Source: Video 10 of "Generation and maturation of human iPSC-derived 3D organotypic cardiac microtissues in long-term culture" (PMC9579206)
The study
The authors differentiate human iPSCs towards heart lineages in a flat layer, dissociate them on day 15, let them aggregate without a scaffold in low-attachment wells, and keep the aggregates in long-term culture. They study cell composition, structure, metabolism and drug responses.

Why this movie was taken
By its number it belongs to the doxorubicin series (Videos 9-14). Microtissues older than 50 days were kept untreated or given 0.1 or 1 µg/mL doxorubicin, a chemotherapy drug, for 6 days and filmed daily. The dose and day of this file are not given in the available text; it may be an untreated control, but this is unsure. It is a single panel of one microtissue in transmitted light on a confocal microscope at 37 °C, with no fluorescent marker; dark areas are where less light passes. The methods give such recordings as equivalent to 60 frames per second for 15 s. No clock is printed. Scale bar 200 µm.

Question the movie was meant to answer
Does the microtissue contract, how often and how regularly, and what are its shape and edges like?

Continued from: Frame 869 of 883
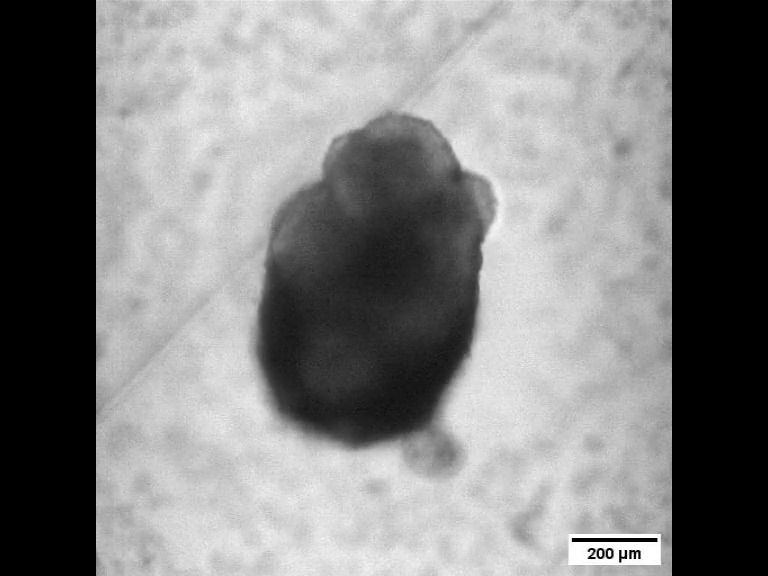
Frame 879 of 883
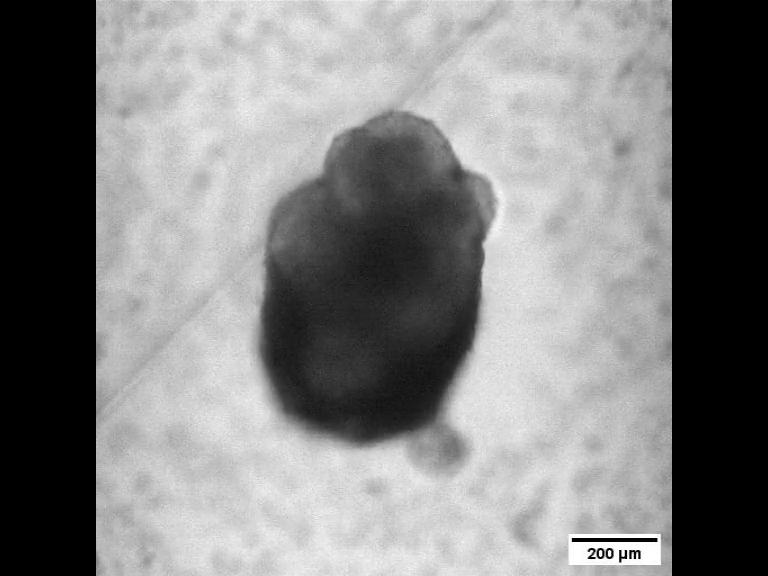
The cardiomyocytes have fired again and the microtissue is contracting for the third time in succession. After the last note the tissue stays in diastole for another six frames; the stroke then builds almost fully within four (0.07 s at the stated rate). In all, the budded end swings about 14 µm sideways and 10 µm inward while the shoulder bulges and the lobed tip shifts only about 4 µm. A coupled action potential and near-synchronous calcium release probably drive it.

The steep phase comes about 29 frames after the one before, giving two consecutive intervals of 0.48-0.5 s. That supports regular pacing over this stretch, within about a frame. Counted from the end of the previous relaxation, the rest lasted about 8-10 frames, close to the ten predicted. The stroke matches its predecessor in size, so the sarcoplasmic reticulum has probably refilled. Drug exposure remains unknown.

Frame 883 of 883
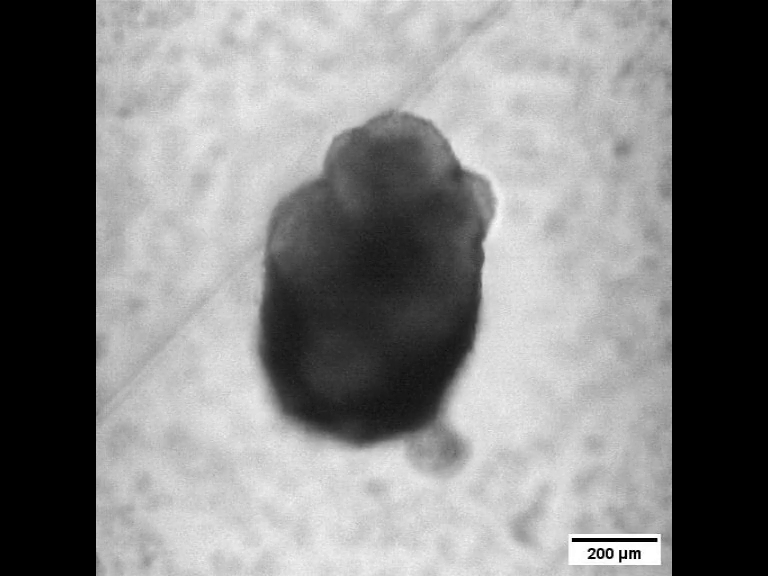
The cardiomyocytes have just passed the peak of this contraction and are beginning to relax as the recording ends. The fast stroke has stopped: over four frames, about 0.07 s at the stated rate, the budded end hardly moves at first, then slips back by about 3 µm, sideways and outward. The shoulder and cleft start back in the same two frames, and the direction and timing match the early turn in the previous beat. Calcium removal is presumably starting to outpace release, letting cross-bridges detach, although the recording ends before the return is complete.

Overall, this microtissue contracts spontaneously as a coupled unit, near 120 beats per minute. Thirty strokes occur, each 29-30 frames (0.48-0.5 s) after the last, with no missed or extra full-sized beat and an unchanged stroke. Its lobed edge stays intact without visible shedding. Contractile function is preserved over roughly 15 s, but this alone cannot reveal drug exposure or hidden cell death.

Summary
This heart microtissue beats on its own as one coupled body. Pacemaker-like cells presumably depolarise, gap junctions spread the action potential, and calcium release makes sarcomeres shorten; calcium removal then lets them relax. Transmitted light shows only the resulting movement.

In every cycle the budded end swings about 17 µm (14 sideways, 10 inward), mostly within 0.05-0.07 s, and peaks briefly. It drifts back over 0.2-0.25 s, fast at first and then slowly, and pauses for roughly 0.2 s before the next stroke. I read these phases as contraction, relaxation and diastole. The opening frames show a relaxation, and the first fast stroke rises at frames 25-29 (0.4-0.5 s). Thirty strokes follow one another to the end (14.7 s), with peak size varying by only about 1-2% (standard deviation) and no lasting shift in resting position. Calcium handling and energy supply are thus probably sufficient over seconds. The edge stays intact and the pale bud attached.

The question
The movie clearly answers the questions of contraction, rate and regularity. The microtissue contracts every 29.3 frames on average (range 28.7-30.0), or 0.49 s at the stated 60 frames per second: about 123 beats per minute. The spread is no larger than the sampling error, and there is no missed or extra full-sized beat, although weak local beats could escape notice. The absolute rate depends on the stated frame rate being right. Frames 817-883 show the cycle most closely, with strokes starting just before 817, 847 and 877.

Shape is answered partly. The tissue is an elongated, lobed body about 0.8 by 0.5 mm, smooth-edged and without visible shedding (frames 1, 615, 883), but its depth and opaque core are hidden. Dose, day and any doxorubicin effect cannot be determined. Videos 9 and 11-14 of the same series also beat, at roughly 80-120 per minute, so beating alone does not sort treated from untreated tissue. Videos 12-14 show frayed edges that this tissue lacks, but without captions this cannot be tied to dose or day.

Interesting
The dense, budded half swings much more than the pale lobes, whose tip shifts only about 4 µm. Muscle may be concentrated there, or the lobes may rest on the dish as a pivot. Both ends shift the same way along the tissue, so end-to-end shortening is under 1%, while the shoulder beside the lobes spreads by roughly 10-15 µm across. The difference is clear; its cause is uncertain. Calcium imaging, troponin staining and filming after repositioning the tissue would separate these.

The rhythm is fast and very even for spontaneous human iPSC-derived heart tissue; pacemaker-type clusters elsewhere ran at 70-90 per minute [PMC5644063]. One dominant pacemaker region might capture the whole tissue. The evenness is well supported over 15 s, the pacemaker idea speculative. Voltage mapping could locate the origin. Ivabradine, which slowed those pacemaker-type clusters, could test for dependence on the pacemaker current. Longer recordings would show whether the rate holds.

The contraction stroke is much faster than the return, reaching its peak in about 0.08 s. Engineered human iPSC heart tissue paced at 3 Hz took about 0.11 s, and an atrial-like version 0.08 s [PMC6294072]. Atrial-like muscle or efficient calcium removal could explain the speed, but bending or rolling could shorten the apparent peak. I am confident of the asymmetry, not the mechanism. Chamber-marker staining, and simultaneous calcium and force recording with SERCA inhibition, would test it.

